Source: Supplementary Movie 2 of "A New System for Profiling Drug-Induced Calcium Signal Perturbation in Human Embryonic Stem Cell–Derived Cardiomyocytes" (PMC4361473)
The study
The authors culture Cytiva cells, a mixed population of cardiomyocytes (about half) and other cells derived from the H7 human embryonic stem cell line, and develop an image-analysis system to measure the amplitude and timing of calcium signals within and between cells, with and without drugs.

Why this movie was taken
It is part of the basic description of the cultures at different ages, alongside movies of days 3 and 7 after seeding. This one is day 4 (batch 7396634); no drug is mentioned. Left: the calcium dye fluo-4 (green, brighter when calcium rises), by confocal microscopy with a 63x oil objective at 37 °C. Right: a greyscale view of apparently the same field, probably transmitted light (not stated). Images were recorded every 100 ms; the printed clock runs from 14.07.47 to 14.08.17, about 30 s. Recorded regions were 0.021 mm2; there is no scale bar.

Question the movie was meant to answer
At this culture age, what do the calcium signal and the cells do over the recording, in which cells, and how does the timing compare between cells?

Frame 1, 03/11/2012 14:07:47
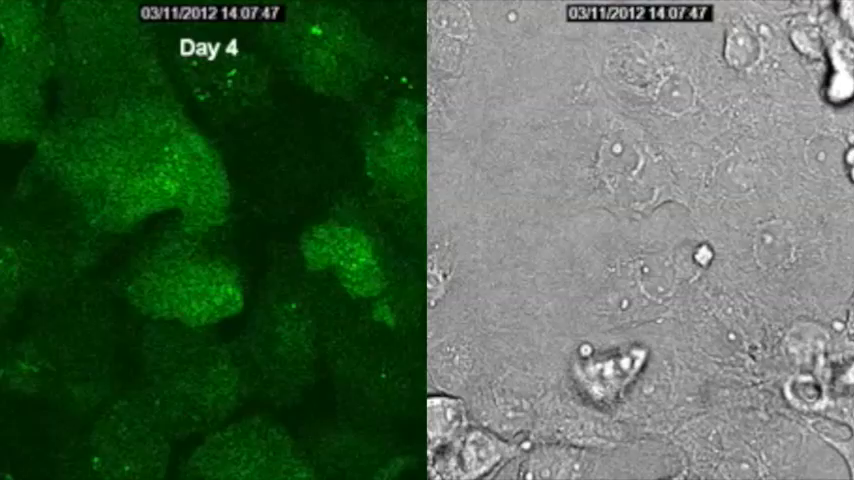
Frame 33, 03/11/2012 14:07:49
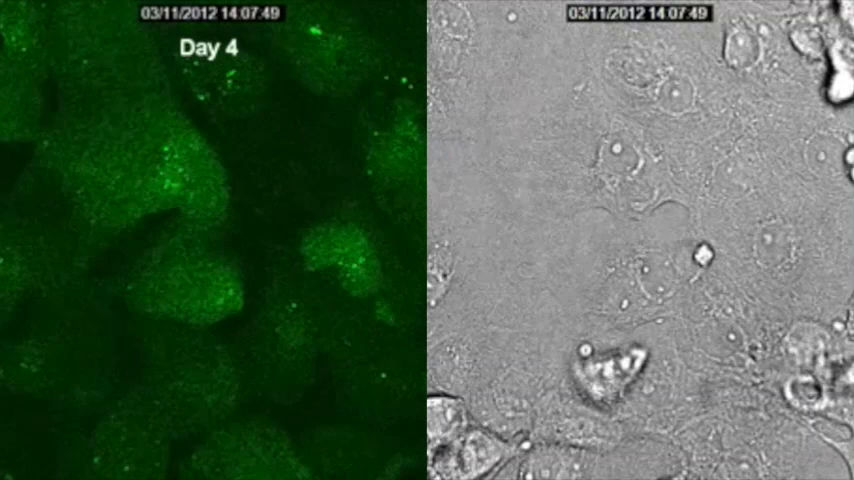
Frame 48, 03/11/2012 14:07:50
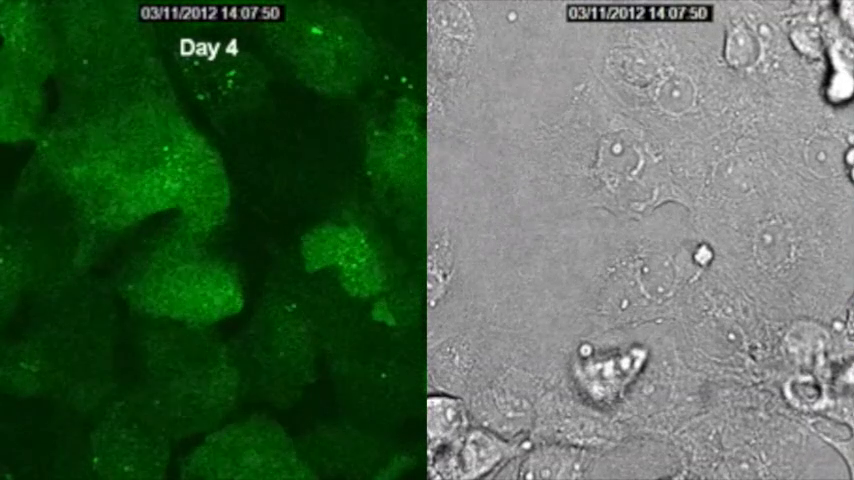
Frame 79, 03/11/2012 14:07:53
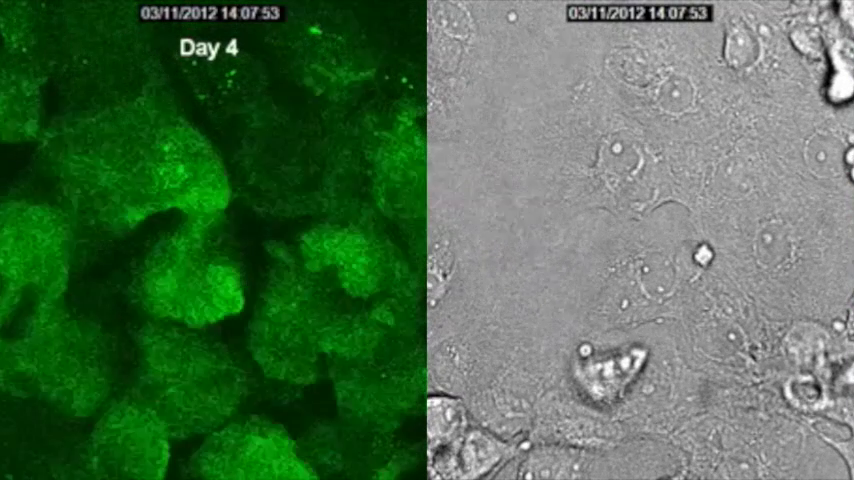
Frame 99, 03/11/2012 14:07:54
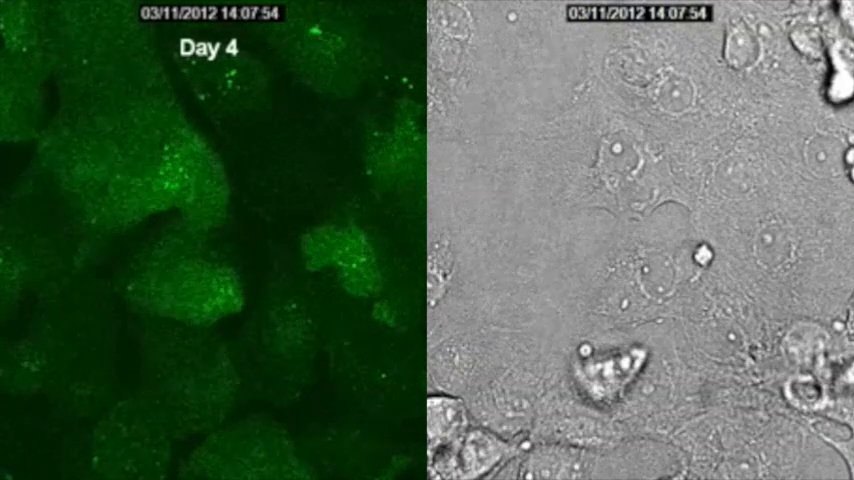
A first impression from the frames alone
Cells brightest at rest recover slowest and the dimmest recover fastest, so the dye itself may set the recovery order. The frames show the three cells brightest between beats holding signal longest, while cells almost invisible at rest (side-edge, polygonal, dark region) clear early. Fluo-4 is a calcium buffer, and high dye concentration is known to slow and prolong transients. Uneven loading could therefore create much of the apparent cell-to-cell difference, which matters for an assay that compares transient timing between cells. Thicker cells or cells with truly higher resting calcium would give the same ranking.

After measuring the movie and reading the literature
Brighter-at-rest heart cells recover more slowly each beat
In one beating sheet of stem-cell-derived heart cells, the cells that glow most between beats take up to about twice as long to lose their calcium signal; the link is real in this field, but its cause, dye load or true calcium differences, was not tested and a similar gradient also exists inside single cells.

First, what could not be tested: dye load was never varied, resting calcium cannot be calibrated with this one-wavelength dye, and nuclei were not stained. The cause therefore stays open.

The pattern is there. Cells in this day 4 sheet fire together but recover differently. The broad, angular and oval cells need 528, 517 and 436 ms to fall from 80% to 20% of their peak; the polygonal cell needs 335 ms and the dim lower cells and dark region 249-258 ms. Across 16 distinct regions over 18 beats, resting light correlates with fall (rho 0.78) and with duration (0.87). It survives display gamma, an assumed saturation correction, exclusion of puncta and correction for position and amplitude. Nine day 7 regions repeat it (rho 0.87); day 3 has no beats. A first measure, from peak sample to half, gave only 0.42 because some areas peak early.

Resting light is not a clean measure of dye. It includes incomplete recovery: the broad cell reads 65 after short intervals and 54 after long ones. Cells of similar resting light can differ greatly, 403 against 249 ms.

The gradient also exists inside cells. Brightness and duration correlate within 11 of 11 boxed cells, with edge blur contributing. My first nuclear boxes were chosen with the decay map in view, so I repeated the test from rings visible in the grey image. Nuclei are brighter than their surround in 13 of 13 and fall more slowly in 11 of 13, median 64 ms; only 9 of 13 have a longer duration, and day 7 does not clearly repeat it. Slower nuclear calcium with a higher diastolic level is published for rat heart cells, so nuclear position in the section probably contributes. Away from nuclei the correlation is still 0.71, with a wide interval of 0.26-0.96.

Dye load remains possible. It predicts the sign, the low relative amplitude and the slower rise. The relative amplitude falls more steeply with decay (log slope -1.8 +/- 0.31) than in nine simulated load settings (-0.03 to -1.23), but the gap is under two standard errors from the steepest and background light could close it.

The paper plots the spread of falling phases in Figure 2A and Supplementary Figure 3 but removes the baseline and measures no decay. I judge this a real correlation of a known kind, shown in two fields.

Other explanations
1. Uneven fluo-4 load buffers calcium (about 28% as main cause; contribution plausible). For: sign, lower dF/F0, slower rise in bright cells (rho 0.58); 5 uM for 1 h at 37 C; survives away from nuclei. Against, weakly: observed log-log slope of dF/F0 on fall is -1.8 +/- 0.31; a one-compartment model over 9 assumed parameter sets gave -0.03 to -1.23. The steepest is under 2 standard errors away and background light can steepen the data, so this does not exclude it. Gradients inside cells need uneven dye inside the cell as well.
2. Calcium-insensitive or compartmentalised dye (about 7%). For: static puncta. Against: an offset cannot alter normalised decay; rho 0.72 with puncta excluded.
3. Thickness and blur from neighbours (about 7%). For: edges mix; the dim area above the broad cell (dF 8) is slow. Against: sharp steps in decay at borders.
4. Display or saturation artefact (about 3%). Against: gamma and saturation tests, no clipping.
Bleaching cannot decide: fall changed about 3% with no F0 trend.

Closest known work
Nearest: PMC6373492 (opened): fluo-4 confocal, rat ventricular myocytes; nuclear transients slower with higher diastolic calcium. Left as new: a ranking of recovery by resting light across cells of one synchronous human stem-cell sheet, and a similar gradient inside cells.
PMC10659987 (opened): fluo-4 and other dyes impair contraction dose-dependently, including in iPSC cardiomyocytes; dose groups, not a cell-by-cell ranking.
PMC9061684 (opened): stronger cytosolic buffering by mutant troponin slows decay in iPSC cardiomyocytes; not dye.
PMC2034355 (opened): indicator used as added buffer in neurons.
Abstract openings only: PMC4405540, PMC5349585, PMC10076390.

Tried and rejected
Time from peak sample to half (rho 0.42) was distorted by early-peaking plateaus; replaced by fall and duration after seeing this, so the measure was not fixed in advance. One script failed on syntax. My earlier claims that nuclei are slower in 8 of 8 and that load predicts slope -1 or flatter were both weakened by a check. Bleaching test uninformative. Peak light as a dye proxy predicts fall less well (rho 0.58). In a joint regression log dF is -0.24 +/- 0.13, not clearly nonzero. Regions share neighbours, so p values are optimistic. Day 7 non-beating bright cells left out.

